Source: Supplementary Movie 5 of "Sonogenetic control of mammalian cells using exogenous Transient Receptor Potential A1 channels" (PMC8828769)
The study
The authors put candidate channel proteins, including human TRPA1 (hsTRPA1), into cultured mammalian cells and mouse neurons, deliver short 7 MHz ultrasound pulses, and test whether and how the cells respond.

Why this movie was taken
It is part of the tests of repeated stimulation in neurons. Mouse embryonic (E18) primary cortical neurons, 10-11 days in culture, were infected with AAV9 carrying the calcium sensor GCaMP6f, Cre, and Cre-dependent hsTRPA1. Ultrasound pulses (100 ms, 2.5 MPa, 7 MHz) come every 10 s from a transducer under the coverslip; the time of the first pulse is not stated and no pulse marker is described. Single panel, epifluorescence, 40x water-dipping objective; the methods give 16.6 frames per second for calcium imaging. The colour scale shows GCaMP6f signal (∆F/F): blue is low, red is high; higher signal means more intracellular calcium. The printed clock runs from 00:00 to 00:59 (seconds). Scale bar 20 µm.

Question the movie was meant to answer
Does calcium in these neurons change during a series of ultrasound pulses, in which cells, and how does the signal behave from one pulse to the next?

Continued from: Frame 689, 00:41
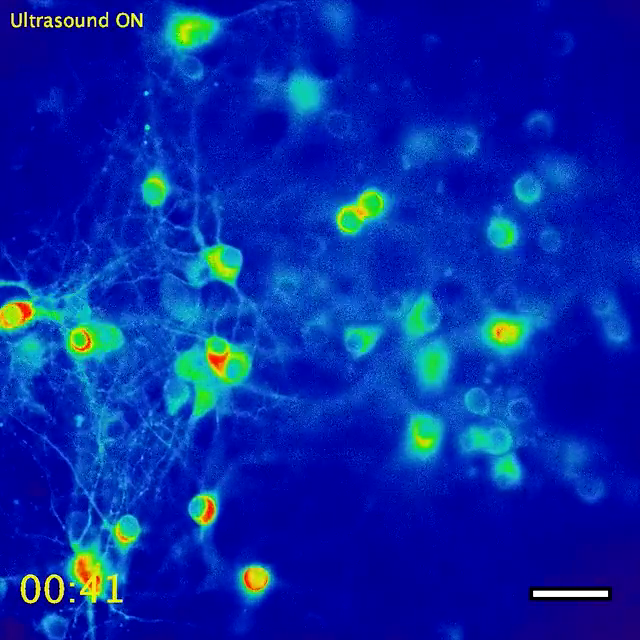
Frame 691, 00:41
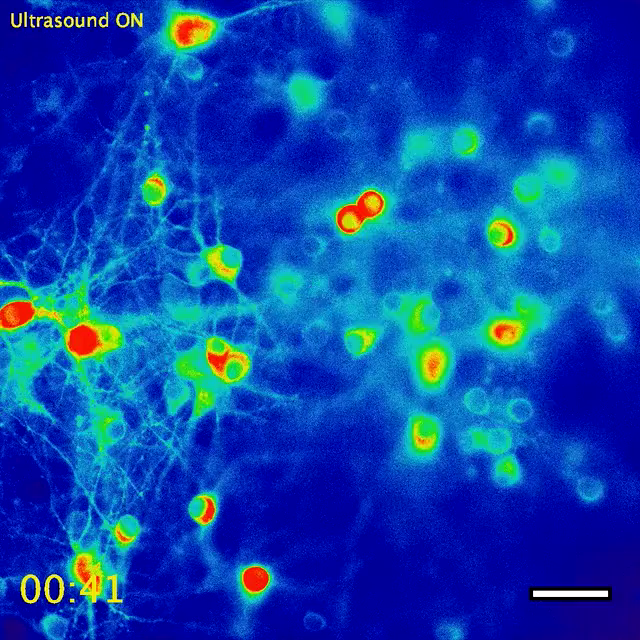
The fourth response now becomes a network-wide burst, as the followers' calcium entry surges within the same clock second. The left-edge neurons, isolated lower cell and upper-edge soma reach the top of the GCaMP6f scale, and a process leaving the upper-edge soma lights up. A soma in the neurite mesh below the left-edge neurons emerges from near background. The round upper-right cells and the diffuse layer around them also rise, while dark patches persist there.

The leaders gain little: the multipolar and crescent-shaped somata hardly change although parts of them are below the scale's limit. Their early entry has probably slowed while synaptic excitation drives the followers, although synchronised late TRPA1 opening could look similar.

The paired cells saturate at their rims first, with their centres following, which supports delayed nuclear calcium or overlying cytoplasm. The right-edge pair still waits, and most of the lower-right group holds its modest rise. That pause suggests an early weak input, with any stronger drive still to come.

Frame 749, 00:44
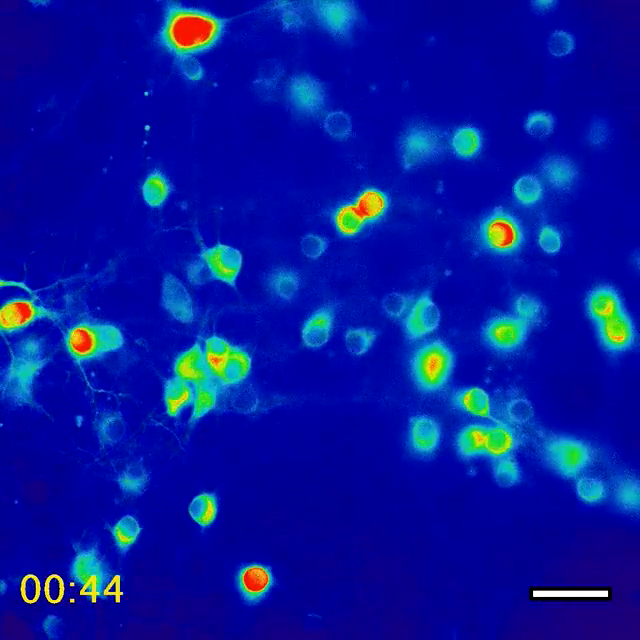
The network completes its fourth response and turns to calcium clearance, with the same late group firing last. As the left cluster and much of the right-hand layer peak around 00:42, the right-edge pair is only partly raised; about half a second later both its cells reach the top of the GCaMP6f scale. The round lower-right soma follows a similar course. The teardrop-shaped soma beside it joins later still, and keeps rising into 00:43 while neurites elsewhere are already dimming. Calcium entry and clearance therefore overlap across the culture, as expected if a local subnetwork is relayed into activity after the main burst, though slow TRPA1 gating remains possible.

The stronger drive suggested in the last note reached only some lower-right cells: the soma just below the round one gains little, and one rim-bright cell stays weak for a fourth time.

By 00:44 most neurites are dark, but the lower-right bundle fades late, matching its late filling. Recruitment holds over four pulses while response size declines: below the scale's limit, peaks are now about 15% lower than after the first pulse, and the late bundle and the soma below the round one have weakened more than most.

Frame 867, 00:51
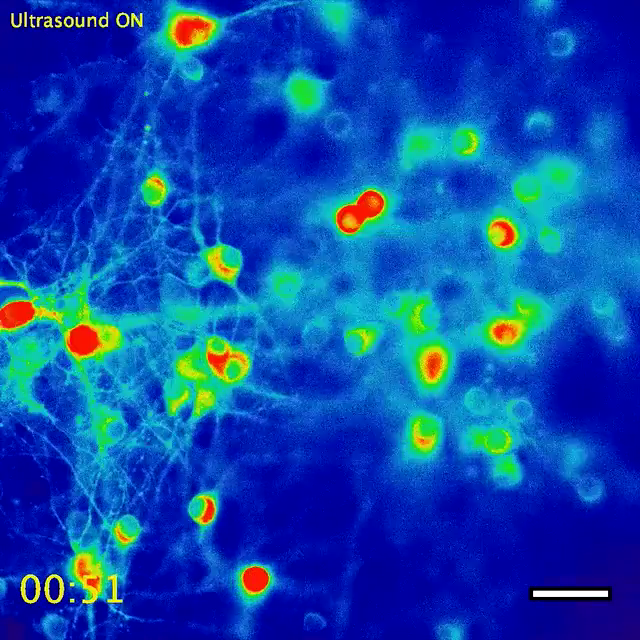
The neurons clear their fourth calcium load and then answer a fifth pulse, so responsiveness has again recovered within ten seconds. GCaMP6f falls quickly to about 00:47, then slowly; by 00:50 neurites are dark and somata near rest. The upper-edge soma leaves the scale's limit just before 00:47, about six seconds after the pulse and sooner than after the first, so slow recovery is not building up.

As the marker appears at 00:51, the usual leaders rise first: the left-cluster cell and multipolar neuron, then the lower-left and crescent-shaped neurons with their dendrites. Over about 0.8 s the left-edge neurons, paired round cells and isolated lower cell follow to the limit, and the left neurite mesh and diffuse right-hand layer fill. This step is more gradual than before, as if recruitment were less synchronous. The right-edge pair and teardrop-shaped soma remain low, their usual delay, which fits synaptic relay or slow TRPA1 gating.

The soma just below the round lower-right one is now brighter than at 00:44, so it probably belongs to the main burst rather than the late group. The soma with the large dim nucleus also fills its cytoplasm, so it is a regular responder that clears slowly.

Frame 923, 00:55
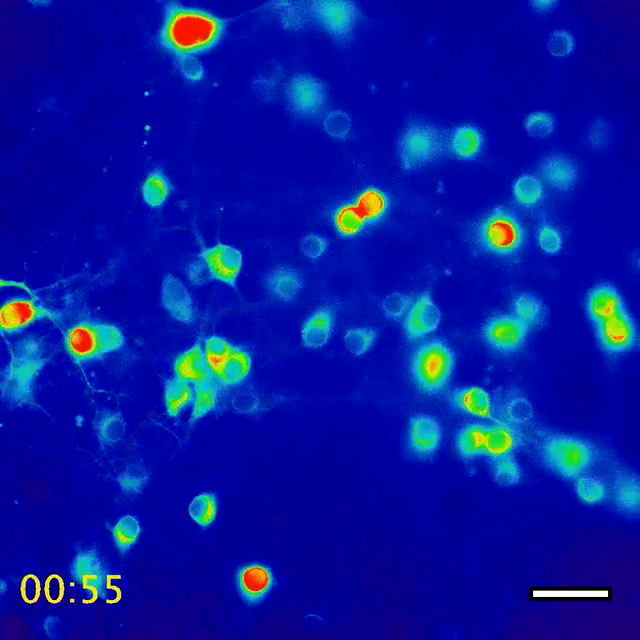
The network finishes its fifth response in the usual order, then turns to clearance, so the late subnetwork still follows the main burst after five pulses. Around 00:52 most left-hand somata, the neurite mesh and the diffuse right-hand layer peak, while the right-edge pair is only partly raised and the teardrop-shaped soma is still low. About half a second later the pair reaches the GCaMP6f limit. The teardrop soma follows later in 00:53, along with a process running from it into the lower-right bundle and the somata along that bundle, even as neurites elsewhere dim. This shared late rise fits synaptic relay through the bundle, though no direction is visible and slow TRPA1 gating remains possible.

The soma below the round lower-right cell peaks early and fades while its neighbours rise, supporting its place in the main burst. One rim-bright cell stays weak again.

By 00:55 most neurites are dark and somata are declining, but the upper-edge soma remains largely at the limit. The same cells still respond, yet less strongly: below the limit, peaks are about a sixth lower than after the first pulse, and the area reaching the limit is over a third smaller. Such mild, graded fading fits partial TRPA1 desensitisation, synaptic depression or channel inactivation; some sensor bleaching may add to it.

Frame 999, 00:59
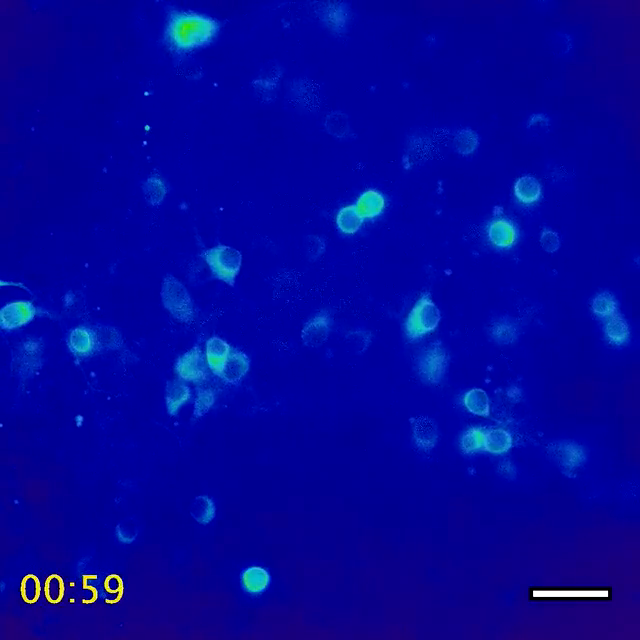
The neurons clear their fifth calcium load without another burst, and the movie ends with most near rest, just as a sixth pulse would be due. GCaMP6f falls quickly until about 00:57, then slowly, while the lower-right neurite bundle goes dark and dim nuclei reappear in many somata. The upper-edge soma leaves the scale's limit around 00:57 and remains among the highest. After each pulse the culture's signal halves within about one and a half to two seconds of its peak, so calcium removal shows no fatigue.

The right-edge pair again drops below the paired round cells. The soma with the large dim nucleus and a rim-bright upper-right cell decline only slowly and end well above their level before the first pulse. Slow clearance is the likelier reason, since both responded to every pulse and both were dim at the start.

Across five pulses, calcium rose and largely recovered each time, in a mostly repeatable order but with gradually smaller peaks. That fits ultrasound-triggered excitation spreading through the culture, but assigning it to TRPA1 needs channel-negative cultures, and separating direct entry from relay needs synaptic blockers.

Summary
These cortical neurons keep cytosolic calcium low, let it in when excited, then remove it through pumps, exchangers and stores. GCaMP6f was low at 00:00, apart from brief, repeated, probably spontaneous transients in one diffuse soma, strongest near 00:05 and 00:08. After the first marked pulse at 00:10, several somata and their dendrites filled within about half a second. Many others followed as calcium rose network-wide, peaking around 00:12, while a group on the right joined last, into 00:13. Neurites cleared within a few seconds; most somata neared rest by 00:20. Further responses came near 00:20, 00:30, 00:40 to 00:41 and 00:51, mostly in the same order but each slightly smaller, and the last was nearly cleared by 00:59. Probably, ultrasound opens TRPA1 in some neurons, whose depolarisation and spiking open voltage-gated calcium channels and may recruit others through synapses. The movie shows calcium only, so TRPA1 opening, spikes and synaptic relay remain inferences.

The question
Yes, calcium changes: it rises in most visible somata and many neurites after each of five pulses, then largely recovers. The frames at 00:20 and 00:59 show recovery; 00:30, 00:41 and 00:51 show leaders and followers responding while the right-edge pair waits. One rim-bright lower-right cell stays weak. The same cells keep responding, but the response fades mildly: where the display is not saturated, the fifth peak is about a sixth lower than the first, and the area at the scale's limit is over a third smaller. Recovery does not slow.

The answer is clear for whether calcium changes, whether responses repeat and the direction of the trend. The true size of the fading is uncertain, because the brightest cells saturate and some bleaching is possible. The movie alone cannot assign the response to TRPA1. In the paper's control neurons without the channel (Supplementary Movie 4), one pulse clearly raises calcium in a single neuron; that dish and its colour scale differ, so it supports a role for TRPA1 without measuring it.

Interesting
1. Largely the same neurons lead, and a steep network rise follows. They may have more TRPA1, be more excitable or receive more acoustic pressure. The order is fairly certain, its cause is not. In HEK cells with TRPA1 but no synapses (Supplementary Movie 1), cells rise one by one over many seconds and stay high, so TRPA1 alone need not give a synchronous step. Against relay, glutamate-receptor blockers barely reduced ultrasound responses in cortical cultures without added TRPA1, and TTX reduced them only partly [PMC8789820]. Tagged TRPA1 and the same blockers here would help: followers should drop out if they need synapses.

2. The peaks shrink from pulse to pulse, most between the first and second, and the fifth burst builds more gradually. TRPA1 is known to desensitise as calcium rises [PMC12805100]; synaptic depression, inactivated channels or bleaching could contribute. I am confident of the trend, not its cause. Longer pulse intervals and a calcium-insensitive reference dye would test it.

3. The right-edge pair and part of the lower-right group repeatedly join late, while other neurites are soon dimming. A relayed subnetwork is plausible; slow channel gating or store release could look similar. Faster imaging, TTX and stimulating single leaders would test this.

4. Several somata, including the upper-edge soma, the paired round cells and a soma with a large dim nucleus, stay above their 00:00 signal between pulses. In most, this residue is largest after the first pulse and does not build up. Slow clearance is likely; focus could contribute. A longer pulse-free recovery and blocked extrusion would test it.

